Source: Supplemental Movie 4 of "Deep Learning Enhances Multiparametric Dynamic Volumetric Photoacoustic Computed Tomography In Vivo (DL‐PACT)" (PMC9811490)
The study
The authors image live rats with a 1024-element hemispherical ultrasound array that detects sound from tissue absorbing laser pulses. Reading all elements ("full") allows 5 volumes per second; a cluster of 256 allows 20. A neural network trained on paired volumes converts cluster volumes into a "prediction" of the full view.

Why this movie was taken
To test 20 Hz imaging of injected indocyanine green (ICG), an absorbing dye, in the kidney region of an anaesthetised Sprague Dawley rat (800 nm stated for the ICG imaging). Panels are maximum amplitude projections; colour shows photoacoustic signal, apparently blue low to yellow high. Top row: first injection, cluster and prediction at 20 Hz, no ground truth (GT). Bottom row: second injection, same region, full, cluster and prediction at 5 Hz, for reference. The rows are separate recordings. Printed clocks run to 41 s; injection moment not stated. No scale bar; one volume is 12.8 mm wide. Individual structures are unlabelled.

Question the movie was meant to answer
How does the signal change over time after dye injection, and how do the views and speeds compare?

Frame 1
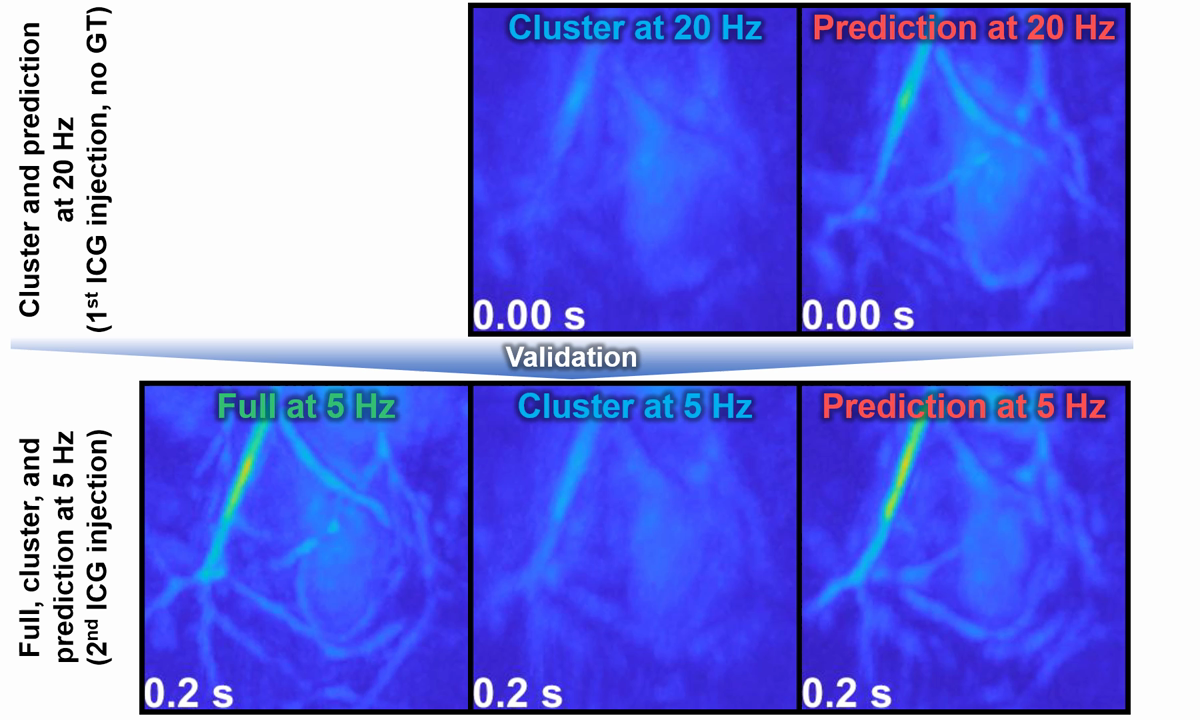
The system is the blood circulation through the kidney region of a living rat. Haemoglobin in red cells absorbs at 800 nm, near where its oxygenated and deoxygenated forms absorb equally, so the baseline mostly maps blood content rather than oxygenation. Injected ICG rapidly binds plasma proteins and largely stays in vessels; the liver, not the kidney, clears it over minutes. The experiment therefore probes bolus delivery and mixing: the heart and lungs spread the dye before arteries, capillary beds and veins carry it through the tissue.

At these first times, blood already outlines a stout, straight vessel that branches at its lower end, and finer vessels surround a diffuse oval region. If each panel spans the 12.8 mm volume, the oval is only about 3 by 5 mm, small for a rat kidney, so it is at most part of one. Dense renal microvasculature would give such an unresolved glow, but overlying vessels are projected onto it. Neither artery nor vein can be assigned yet.

Most tissue is dim, consistent with a pre-bolus state, though injection time is unknown. The main vessel is brighter in the second-injection prediction than in the first, yet the two cluster views show it almost equally bright, so the difference probably comes from the reconstruction rather than residual ICG. The cluster view loses most fine branches; the prediction recovers many seen in the full view, but not the bright short segment crossing the oval.

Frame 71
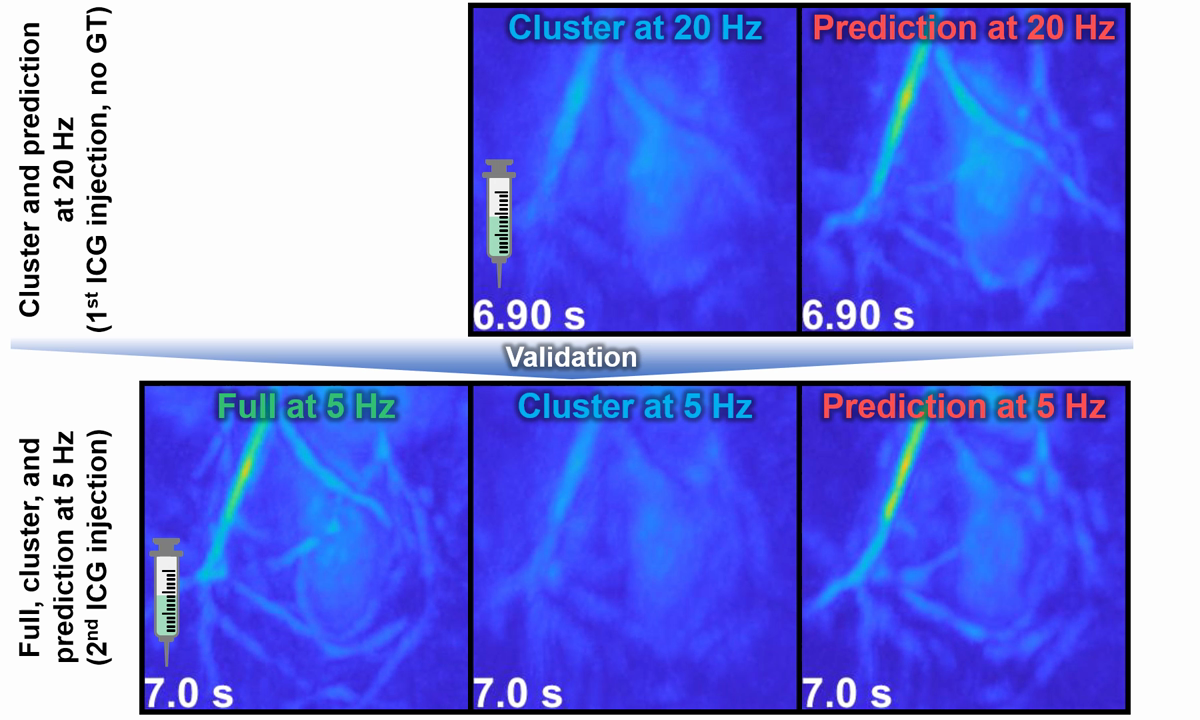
In the first recording the circulation is already leaving its baseline. The main vessel, flat for about 4 s, brightens steadily from about 4.7 s; by 6.90 s the oblique vessel, the branching point and the vessel along the oval's far edge have begun to follow, and the surrounding tissue glow is just starting to rise. The cluster view shows the same gains, so the network did not invent them. A syringe symbol appears in both recordings at about 6 s, apparently marking ICG injection.

Dye given into a vein must first pass through the heart and lungs, so a rise that precedes the symbol means either that the symbol is only approximate or that the earliest change is motion. Laser variation would have brightened every vessel together, whereas the main vessel moves first, so early dye arrival is a real possibility. The injection site is not stated. The oval bed brightens slightly near 6-7 s, too little to show capillary filling.

Before the second injection, the full view holds the main vessel, its branches and the oval bed almost constant, apart from brief dips, as expected for a steady blood pool. The same symbol time therefore does not correspond to the same dye arrival in the two recordings.

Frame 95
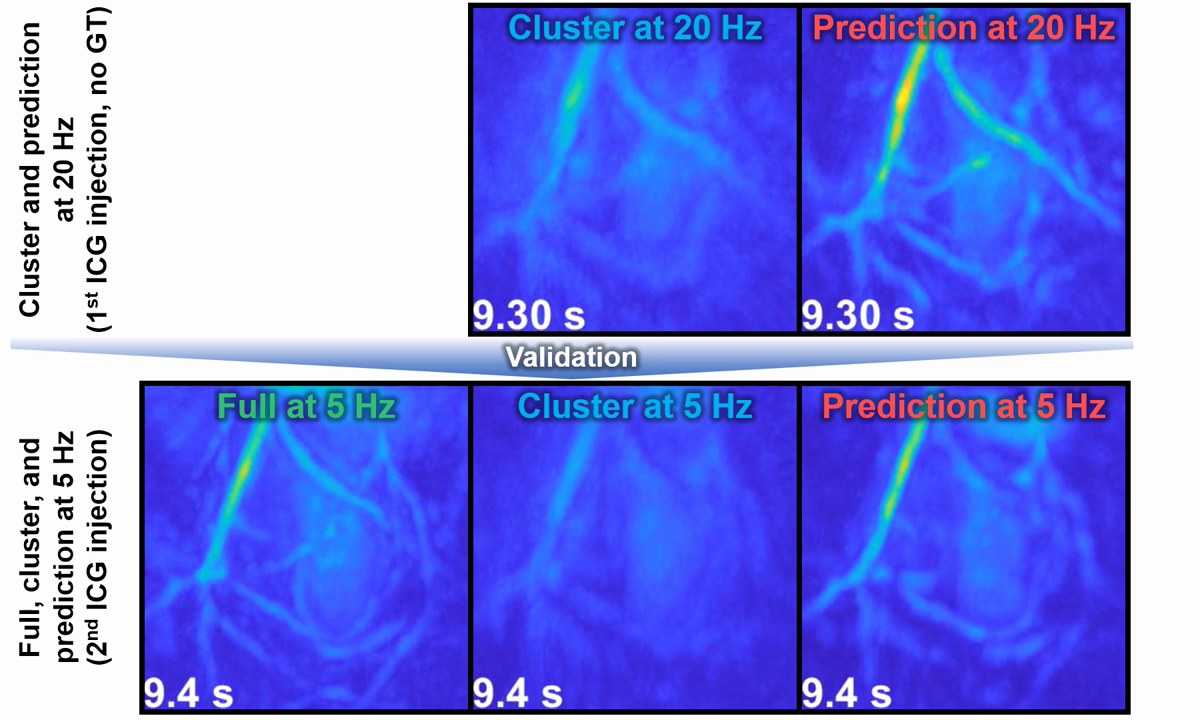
In the first recording, ICG-laden blood is probably filling the larger vessels, about 3 s after the syringe symbol appeared. The main vessel has brightened continuously since about 4.7 s, its lower branches and the oblique vessel beside the oval bed now stand out too, and the vessels along the oval's lower and far edges become traceable. The cluster view shows these gains as well, and the weak glow of the surrounding tissue also climbs. Continuous brightening across several vessels over about 4 s fits dye arrival better than a single breath.

The oval bed has not brightened with these vessels; its small gain near 7 s has gone. Dye filling conduits before capillaries would explain that, though it does not identify the main vessel as an artery; motion that sharpens vessels remains possible. The predicted short segment crossing the oval now matches one in the second-injection full view, suggesting a real vessel.

After the second injection, the full view stays essentially at baseline at 9.4 s, just after the symbol fades. Injection speed or symbol timing may differ between recordings.

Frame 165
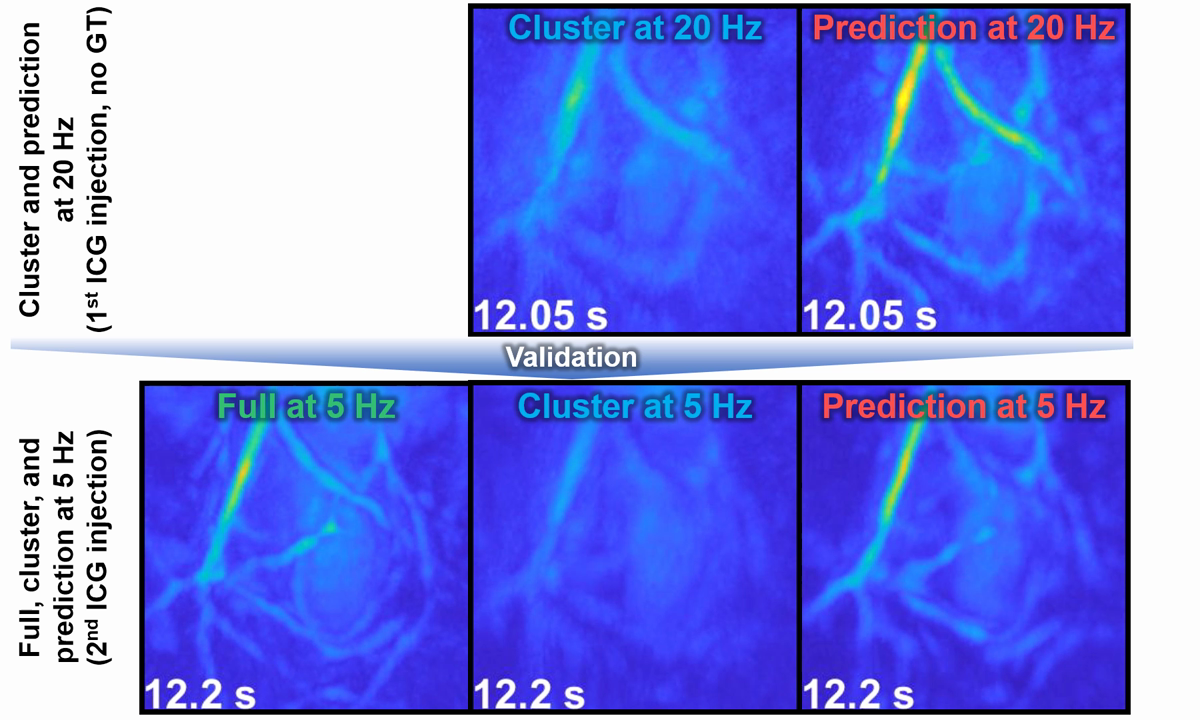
After the first injection, ICG-laden blood is probably still filling the vessels. The oblique vessel climbs steadily from 9.3 to 12.05 s, the vessel along the oval's far edge strengthens, and the cluster view shows both gains. The main vessel continues upward more slowly, nearing the top of the display range in the prediction. The vessel descending toward the oblique one, hardly changed until about 9 s, now begins to brighten, so it starts roughly 3 s behind the others. Such a delay could mean a longer path, perhaps venous, though depth could affect it. The oval's interior barely changes, so no strong capillary filling is visible.

After the second injection, the full view shows no general rise until about 12 s, some 6 s past the symbol's appearance. The thin vessel crossing the oval then brightens abruptly by 12.2 s after a nearly steady baseline, and the main vessel edges up. The tissue moved slightly near 11 s, so this could be either a small position change or the first dye. The matching prediction recovers the crossing vessel only weakly, so its appearance in the first recording says little about dye.

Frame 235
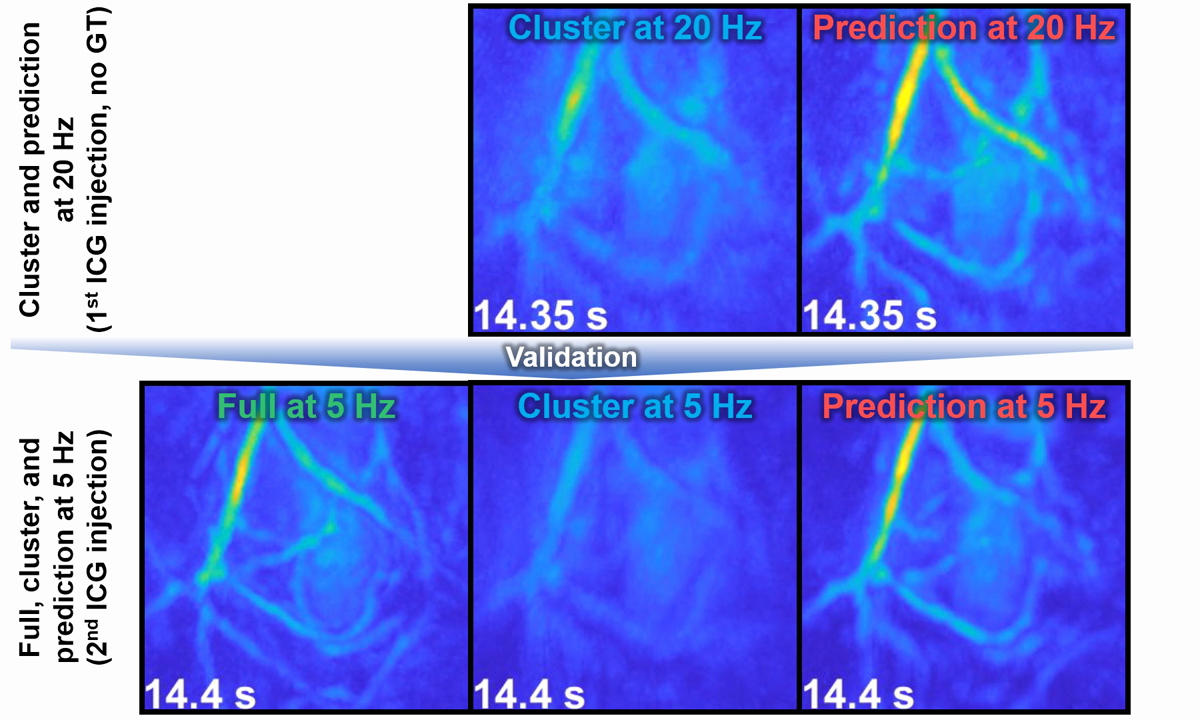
ICG-laden blood is probably now entering the larger vessels after the second injection too. In the full view, the main vessel, the oblique vessel, the branching point and the curved vessel along the oval's lower edge all climb from about 12-12.6 s, and by 14.4 s they are clearly above baseline; the cluster view and prediction rise with them. The thin crossing vessel keeps most of its earlier gain. A shared rise across vessels that hold their positions fits dye better than breathing. It begins about 6 s after the symbol, later than the first injection's onset, perhaps because of slower delivery or different symbol timing.

After the first injection, the main and oblique vessels climb further, and this persistence favours circulating dye over motion. Between 12.35 and 13.10 s, the authors' arrow travels from near the main vessel's branching region along the oval's lower edge, around its end, up the far edge and then outward, presumably marking flow direction. It covers roughly 9 mm, implying about 1.2 cm/s if it tracks a dye front. No such front is visible: the vessels along this route brighten together over several seconds, with no orderly advance from start to end. The oval begins a modest rise, accompanied by the surrounding tissue, so capillary filling within it is not isolated.

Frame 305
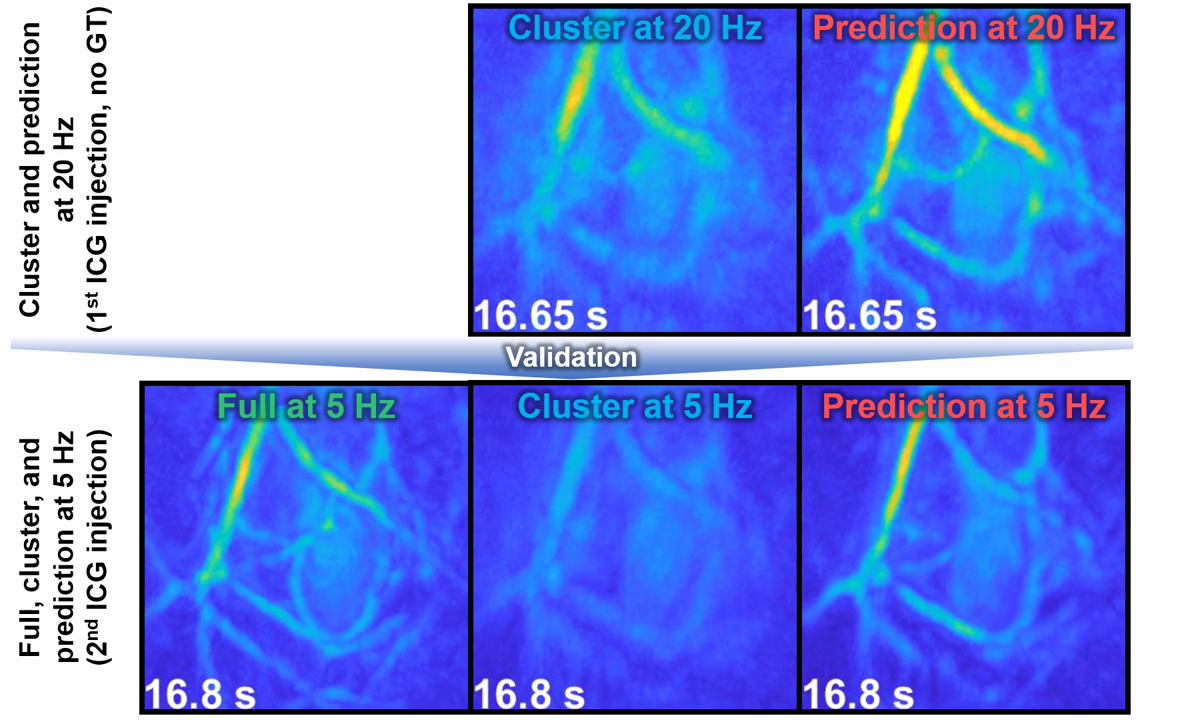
After the first injection, ICG is probably still accumulating in the circulating blood. The oblique vessel strengthens further, mostly by about 15.5 s and then more slowly, and the lower-edge vessel, the crossing vessel and a spot on the oval's far edge also gain signal. The cluster view, which is not saturated, shows the main vessel still climbing until about 15.6 s. The main vessel's upper part is at the top of the display range in the prediction, so further gain there is hidden. A climb lasting about 10 s without washout suggests slow delivery, or early recirculation overlapping the first pass, rather than a compact bolus. The oval's interior rises modestly, together with the surrounding tissue. The descending vessel continues to lag the others, the only clear order among vessels.

After the second injection, the full view pauses after about 15 s: the main vessel dips slightly and the lower-edge vessel and branching point stop climbing, but all remain well above baseline while the oblique vessel still gains. The dye signal has therefore not been lost, and a small change in tissue position could cause the dip. The crossing vessel flares at 14.8-15.2 s and then falls back to its earlier raised level, fitting motion better than dye. The prediction catches this flare only weakly and underestimates the oblique vessel.

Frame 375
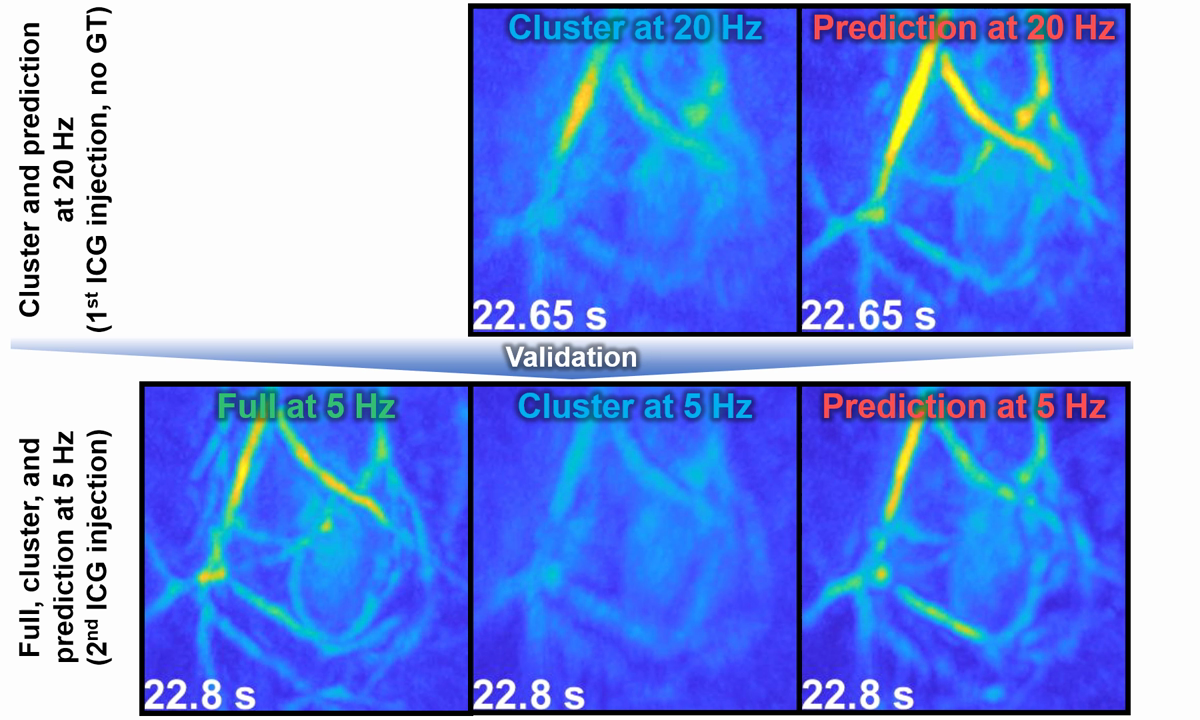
After the first injection, ICG in the larger vessels probably reaches its peak. In the unsaturated cluster view the oblique vessel tops out near 20 s and the main vessel near 22 s, about 16 s past the symbol, after a dip at 18-19 s. Peaking this late fits slow delivery and recirculation. The lower-edge vessel and far-edge spot are highest near 17-18 s and then weaken.

The descending vessel, slowest to start, gains most in this interval and peaks last, near 23 s, in both views. Its climb was under way before any shift, so delayed, perhaps venous, filling is plausible. A separate event follows at about 19.0-19.3 s: the vessels jump by roughly 0.3 mm and stay there. The branching point brightens and the oval bed dims around this step, so these sudden changes probably reflect a lasting posture shift rather than dye.

After the second injection, the full view resumes a nearly steady climb from about 17 s, with the oblique vessel, branching point and lower-edge vessel gaining through 22.8 s and the tissue glow rising too. Only the main vessel dips, at 21-23 s. The descending vessel again starts late, near 17 s, some 4 s behind the others. The prediction follows the branch and lower-edge gains but still underestimates the oblique vessel.

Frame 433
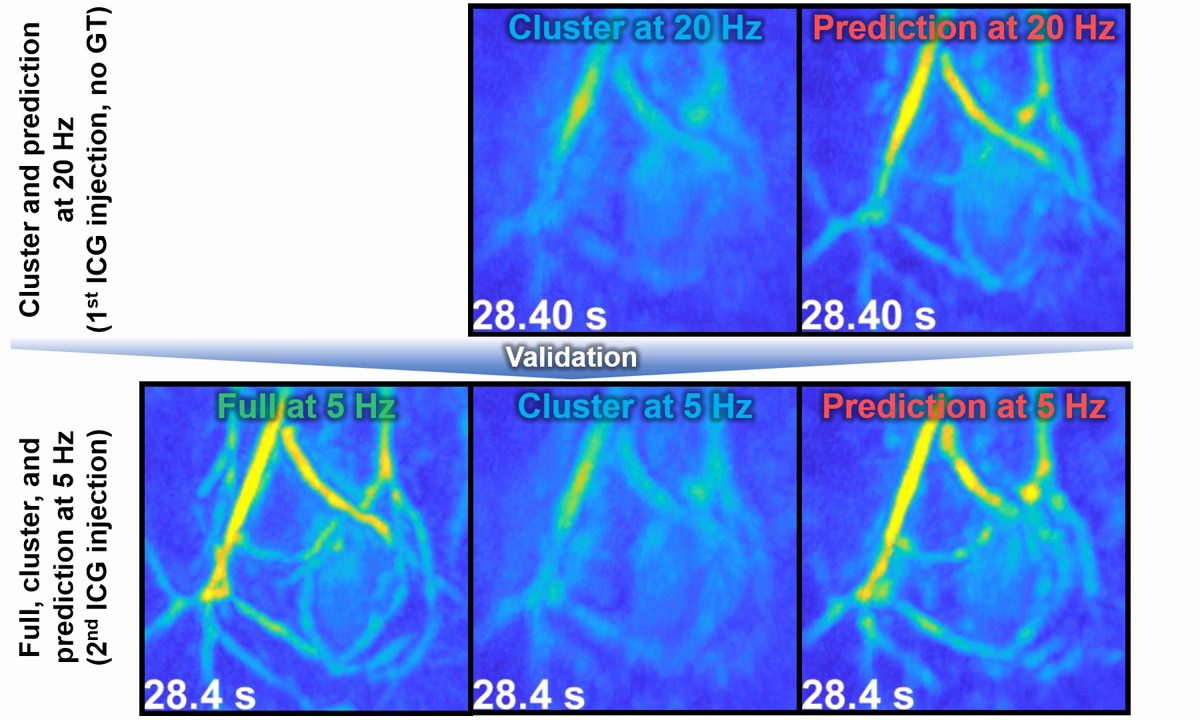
ICG-laden blood is probably still accumulating after the second injection. In the full view, the main vessel strengthens from 22.8 to about 26 s, high signal spreads down to its branching point, and the prediction follows. This continues a climb that began near 12 s, so dye arrival is convincing and suggests slow delivery and mixing rather than a compact bolus.

Between 26.8 and 27.4 s the whole vascular tree jumps by about 0.7 mm and remains displaced. No return follows, so this is a lasting posture or body shift rather than an ordinary breath. The oblique and descending vessels and the main vessel in the cluster view look brighter afterwards, while the lower-edge vessel and oval bed look weaker; moving relative to the light and the detectors could cause these opposite changes, so only the rise before the jump is secure. The prediction now recovers the upper oblique vessel well, but its far end remains weak.

After the first injection, signal begins to decline. The far part of the oblique vessel, the branching point and the descending vessel weaken in the prediction, and the unsaturated cluster view shows the main vessel starting to fall as well. This happens without another positional jump, so dye mixing into the whole blood volume is the simplest reading. The oval bed holds nearly constant.

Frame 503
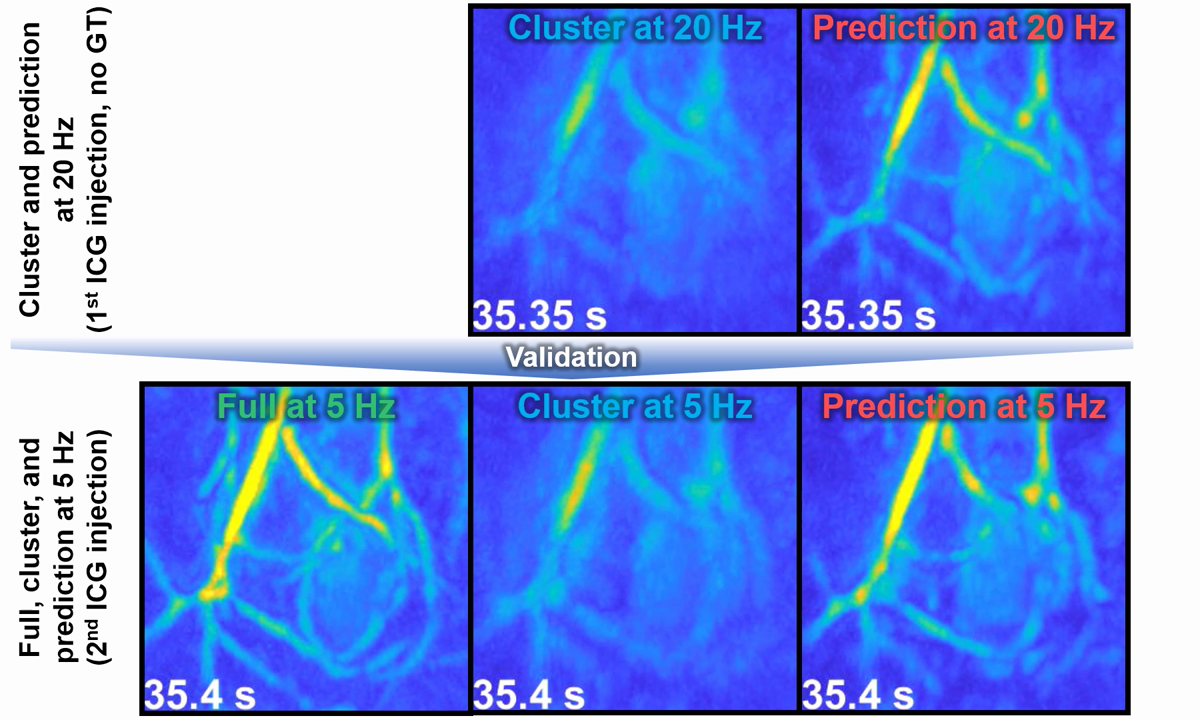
ICG-laden blood passes its peak after the second injection. The full view's main vessel and branching point stay near the display ceiling, so small changes there are hidden, but the unsaturated cluster view shows the main vessel highest near 31 s and slightly lower by 35.4 s. The far part of the oblique vessel, the lower-edge vessel and the crossing vessel also weaken modestly, with the tissue staying in its new position. Plasma-bound dye recirculating and slowly mixing would look like this. The prediction holds the main vessel but still drops the far part of the oblique vessel.

After the first injection, the vessels continue a gradual decline. In the cluster view the main vessel falls through the interval, by 35.35 s to well below its peak near 22 s, and the oblique vessel fades too; in the prediction its far part also steps down at about 33.5-34 s, which a small shift could explain. The oval bed stays nearly constant, so the vessels lose signal relative to it. In healthy Sprague Dawley rats, plasma ICG falls by about 38% per minute [PMC8682902], so liver clearance probably contributes, but the vessel loss is faster than that alone would give; mixing into a larger blood volume is the likely remainder.

